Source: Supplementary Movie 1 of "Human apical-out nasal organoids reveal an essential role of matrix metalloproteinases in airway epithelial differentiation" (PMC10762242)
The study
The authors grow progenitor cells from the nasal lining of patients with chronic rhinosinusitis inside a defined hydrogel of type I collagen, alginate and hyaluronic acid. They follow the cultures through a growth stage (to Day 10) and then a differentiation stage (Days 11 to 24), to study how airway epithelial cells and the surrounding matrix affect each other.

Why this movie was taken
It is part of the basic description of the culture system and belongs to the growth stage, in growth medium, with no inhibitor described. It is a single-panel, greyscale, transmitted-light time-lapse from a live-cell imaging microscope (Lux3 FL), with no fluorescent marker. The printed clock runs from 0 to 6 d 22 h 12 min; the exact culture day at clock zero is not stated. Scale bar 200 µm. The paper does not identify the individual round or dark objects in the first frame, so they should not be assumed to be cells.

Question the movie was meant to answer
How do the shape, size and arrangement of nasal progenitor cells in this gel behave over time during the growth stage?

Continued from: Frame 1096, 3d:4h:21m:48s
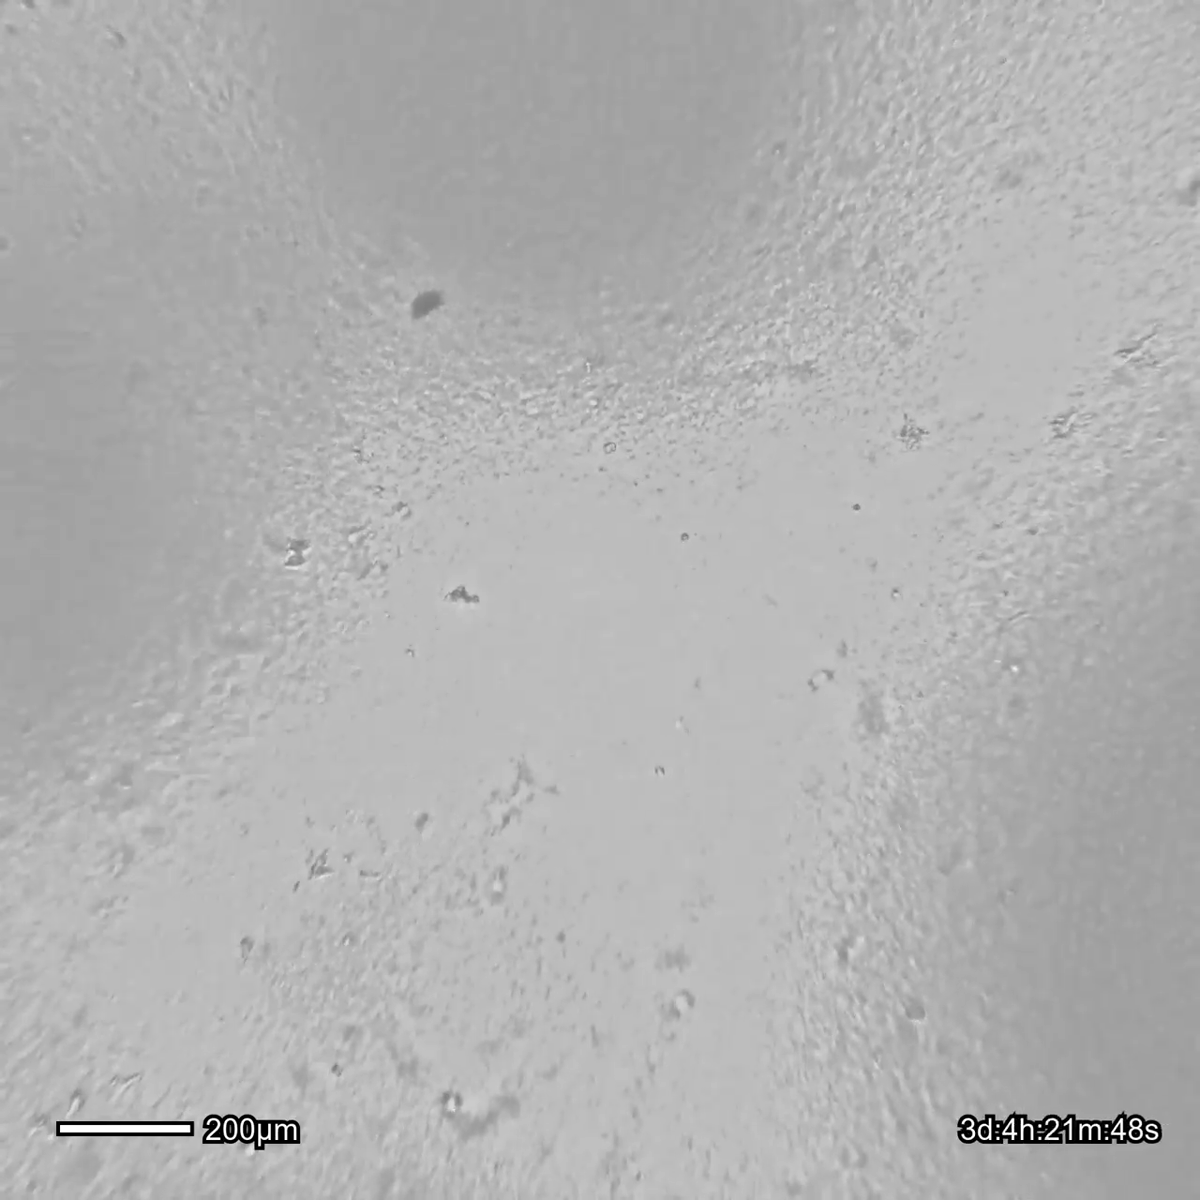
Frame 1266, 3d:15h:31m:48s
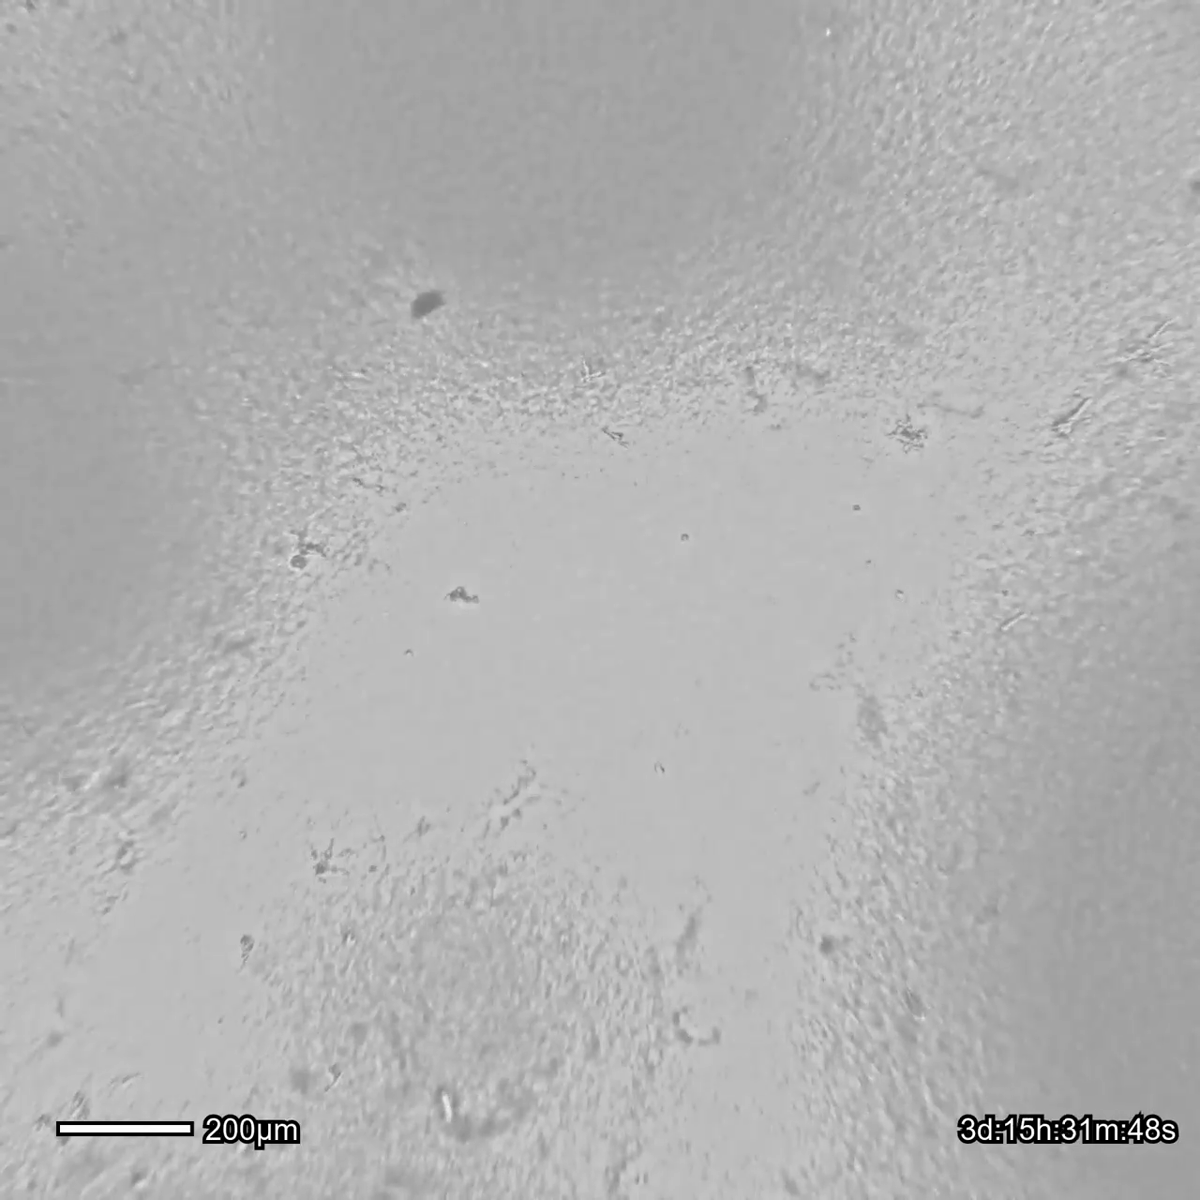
More progenitors are leaving the rounded state, and spreading now looks common among the cells that can be traced. Above the centre, a round cell becomes a spindle about 35–40 µm long, and its neighbour gains short branches. The lower far-right cell lengthens to roughly 60 µm. These are probably real shape changes: several small round bodies close to them stay sharp and unmoved, arguing against refocusing.

Two bright-centred rounded bodies change in different ways. The one right of centre stays round until about 3d 10h, then within two hours gives way to faint, broken processes; rapid flattening is possible, but so is rupture and death. The lower one opens late into a thin, curved body about 70 µm across, probably by adhesion-driven spreading.

The paired body left of centre ends with a branched upper part and a rounded lower lobe. Mitotic rounding or retraction could explain this; no division is visible. The lower-left cell keeps its place while its side element fades. Cells remain individual, without organoids.

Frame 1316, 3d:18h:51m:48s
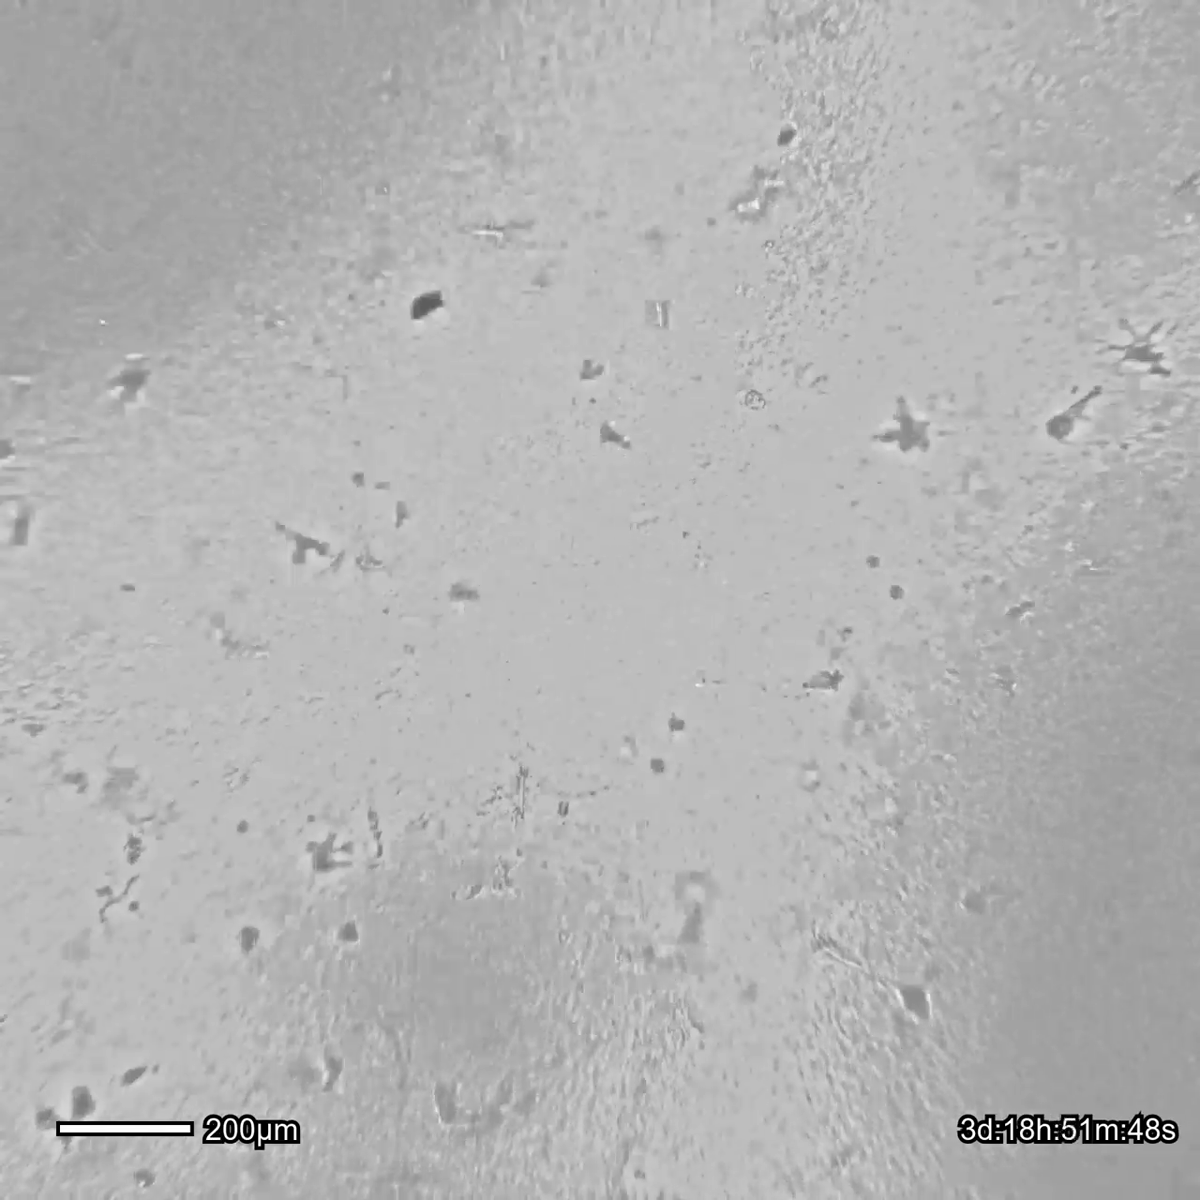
The progenitors probably changed little here, but the final view shows that spreading is far more widespread than I could count. From 3d 16h 21min to 18h 11min the traceable cells hold their shapes, several of them behind the merged upper shadow. In the next 20 minutes cells outside the shadow abruptly turn from faint outlines into solid, sharp bodies while the shadow itself has not yet moved, so the depth in focus changed first, perhaps at culture handling; the clump nearer the centre blurs as cells sharpen. Only in the following 20 minutes does the shadow retreat and unmask the upper-left cells.

The lobed body right of centre now reads as a star-shaped cell about 85 µm across, and the lower far-right cell as a rounded body with one long process. These shapes suggest some cells grip collagen in several directions while others polarise. The paired body is branched without a distinct lower lobe, so respreading or focus could explain it.

A solid body now lies among the faint processes where I suspected rupture, which weakens that reading. Many round bodies persist, and no organoid is assembling.

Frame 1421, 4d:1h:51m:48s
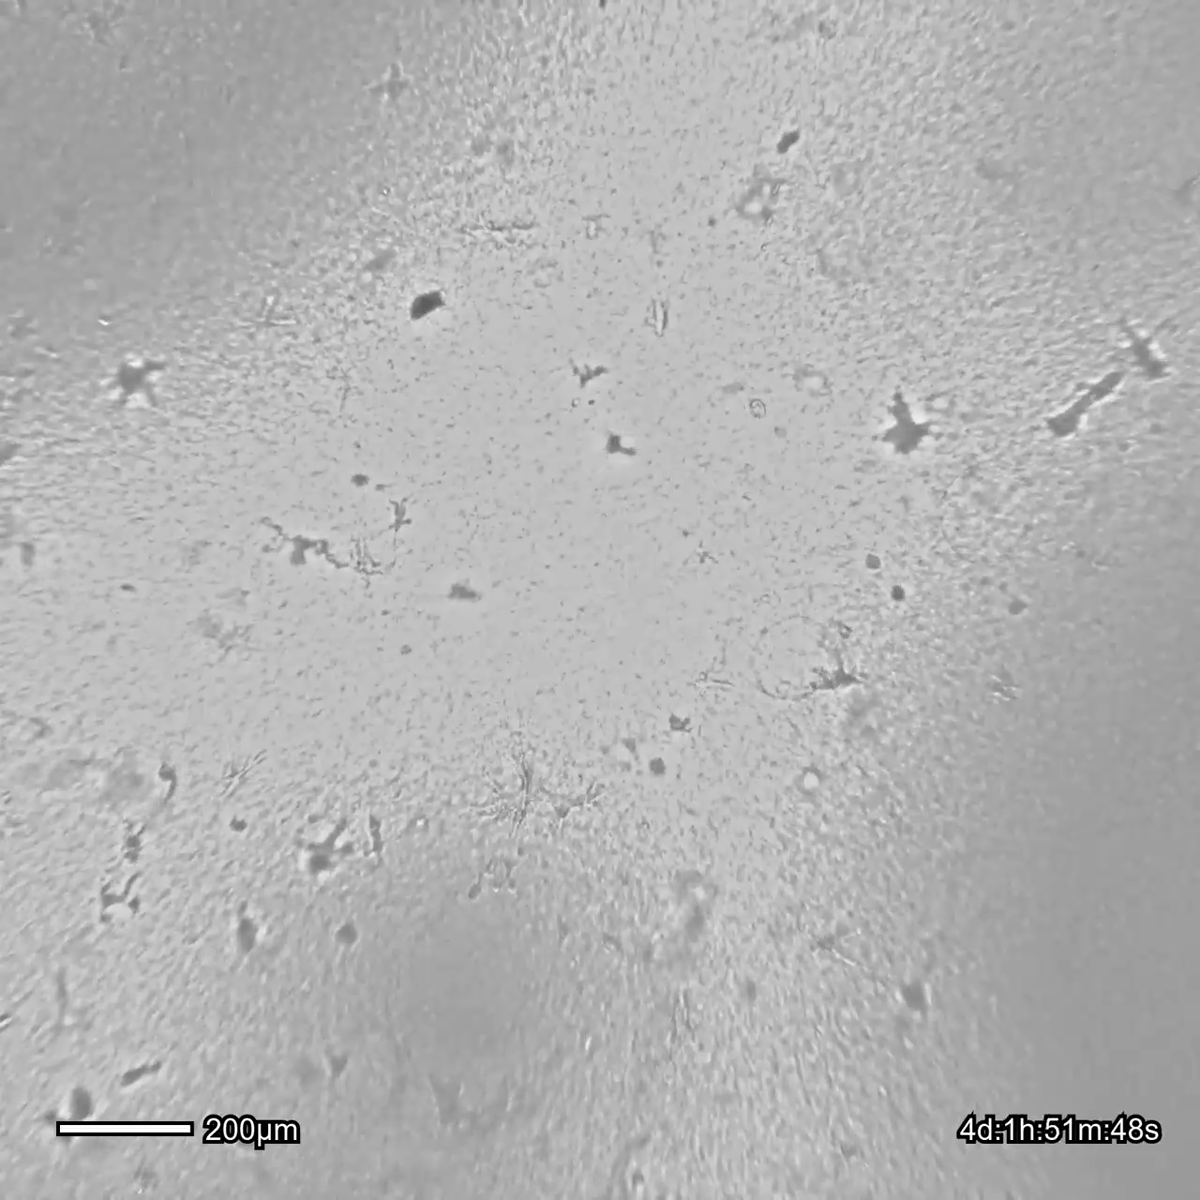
The progenitors are now extending and withdrawing processes quickly, and some are beginning to reach their neighbours. The cell at the left edge lengthens to at least 100 µm by 3d 23h 31min, then collapses within 20 minutes, by 4d 0h 52min, into a compact body separate from material at the edge. It re-extends crosswise and fades to a short body, probably as myosin tension overcomes weak collagen contacts. The upper-left cell broadens and then draws into a compact star. The cell below and right of centre grows curved, branching processes while its body stays anchored.

In the lower left, a dark body travels round the wall of a rounded pocket about 100 µm wide, right at about 3d 20h 30min and there again some five hours later. The pocket lies where a bubble sat on the first day, so it is almost certainly a bubble imprint.

At the far right, the one-process cell elongates to about 130 µm, narrowing the gap to its neighbour until their tips almost meet. Fine branches also bridge much of the space between the paired body left of centre and a nearby cell. These could become cell–cell contacts, but junctions cannot be seen. Some fine branches sharpened in the first hour, probably optically. Small round bodies persist, and I see no division or organoid.

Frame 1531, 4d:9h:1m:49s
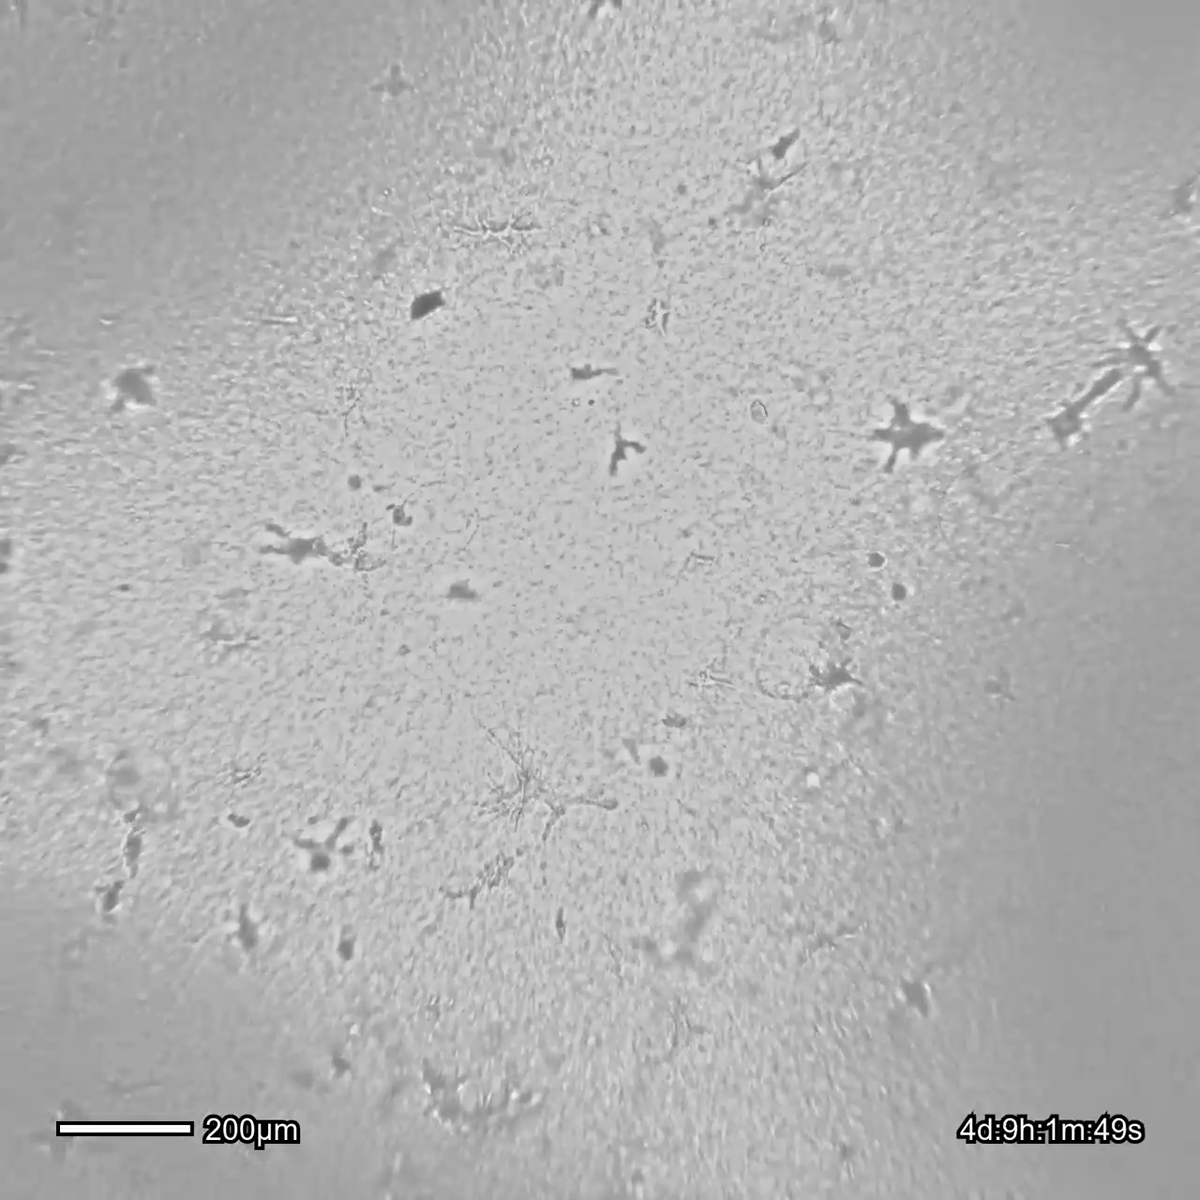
The progenitors are making more contacts and still reshaping quickly, and one is most likely crawling round and round a cavity. In the lower left, a curved dark body hugs the rim of the rounded pocket. It moves from the right side over the top by about 4d 2h 50min, down the left side, under the base and back to the right by 4d 6h 40min, then starts another lap in the same direction. One cell circling in about five hours fits best, at roughly 60 µm per hour, though it is fainter on the left side and a second cell taking over there cannot be excluded. The pocket is the imprint of a first-day bubble. Its wall probably guides the cell while open space or liquid frees it from confining matrix.

At the far right, the upper cell becomes many-pronged and now appears to touch its neighbour's long process; adhesion remains unproven. A compact cell near the centre opens into three prongs between 4d 4h 11min and 5h 21min, while the upper-left star and a U-shaped lower-left cell retract. Protrusion and contraction therefore remain local, and no organoid has formed.

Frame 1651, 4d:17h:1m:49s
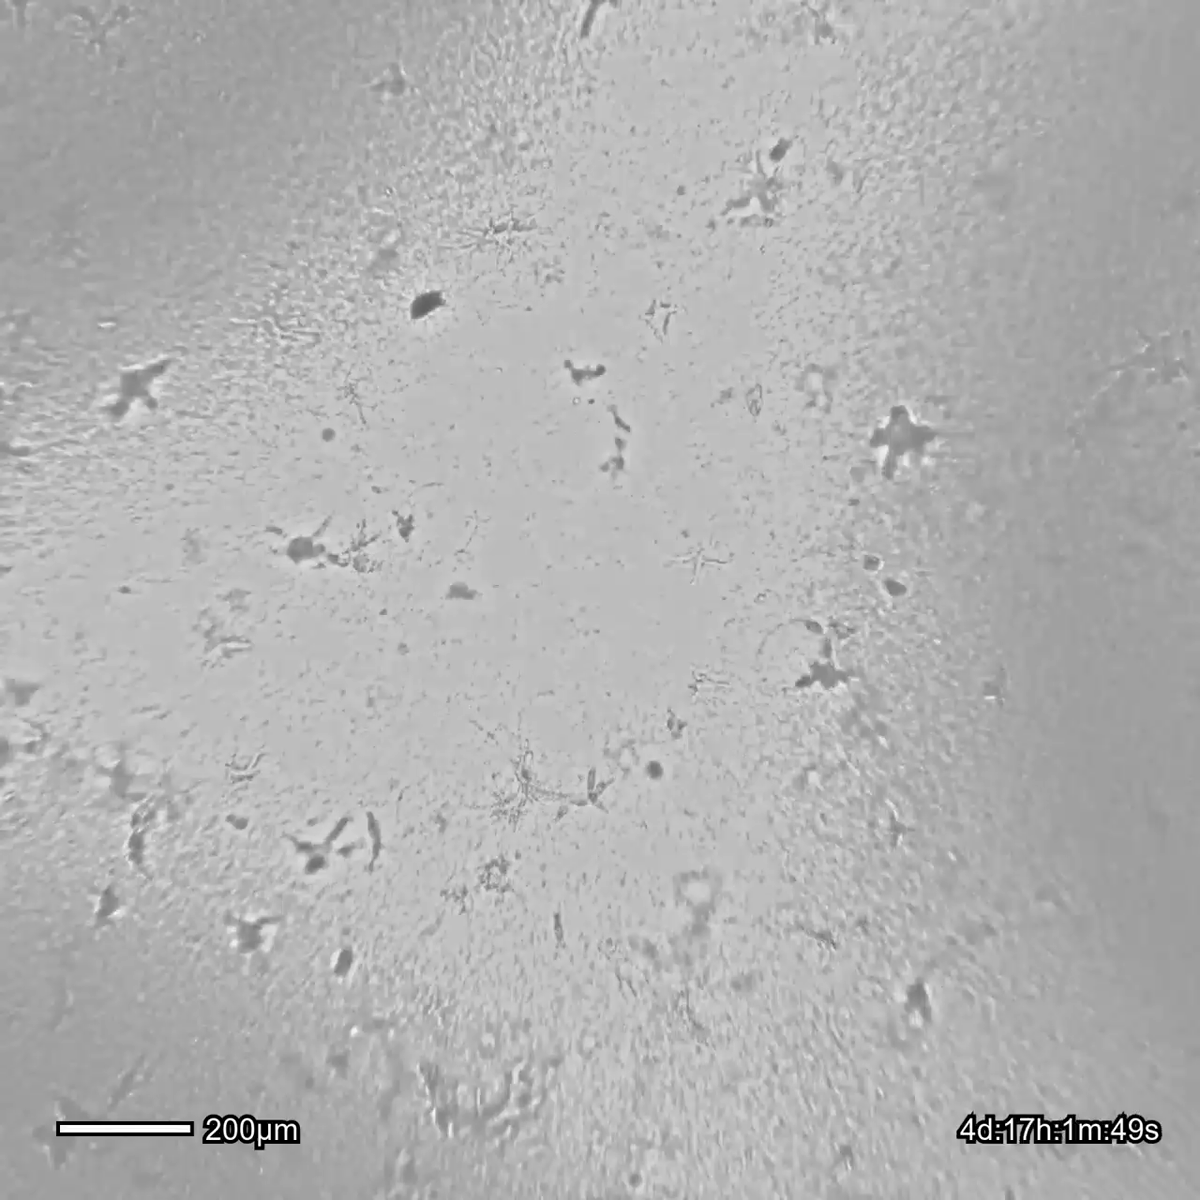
The progenitors keep remodelling individually, but one contact now looks durable, and a second bubble imprint clearly guides movement. At the far right, the many-pronged cell and its long neighbour stay touching from 4d 9h to at least 15h 31min, longer than a passing touch, though junctions remain unproven. The returning condensation shadow then probably hides them.

Below and right of centre, a jagged cell sits at the base of a rounded pocket about 100 µm wide, exactly where a bubble dissolved on the first day. By 4d 13h 20min it reaches along the wall; by 14h 50min a separate-looking body lies on the left wall, then passes over the top and is at the upper right by 17h, having covered more than half the rim in under four hours while the jagged cell stays behind. A second cell leaving the first, or a daughter cell, would fit; division was not seen.

The upper-left star re-extends to about 120 µm, while the paired body's left part becomes compact with thin processes. The central three-pronged cell draws out into two or three thicker bodies in a line with thin or invisible links. This may be one stretched cell or several; division is possible but was not resolved. No organoid has formed.

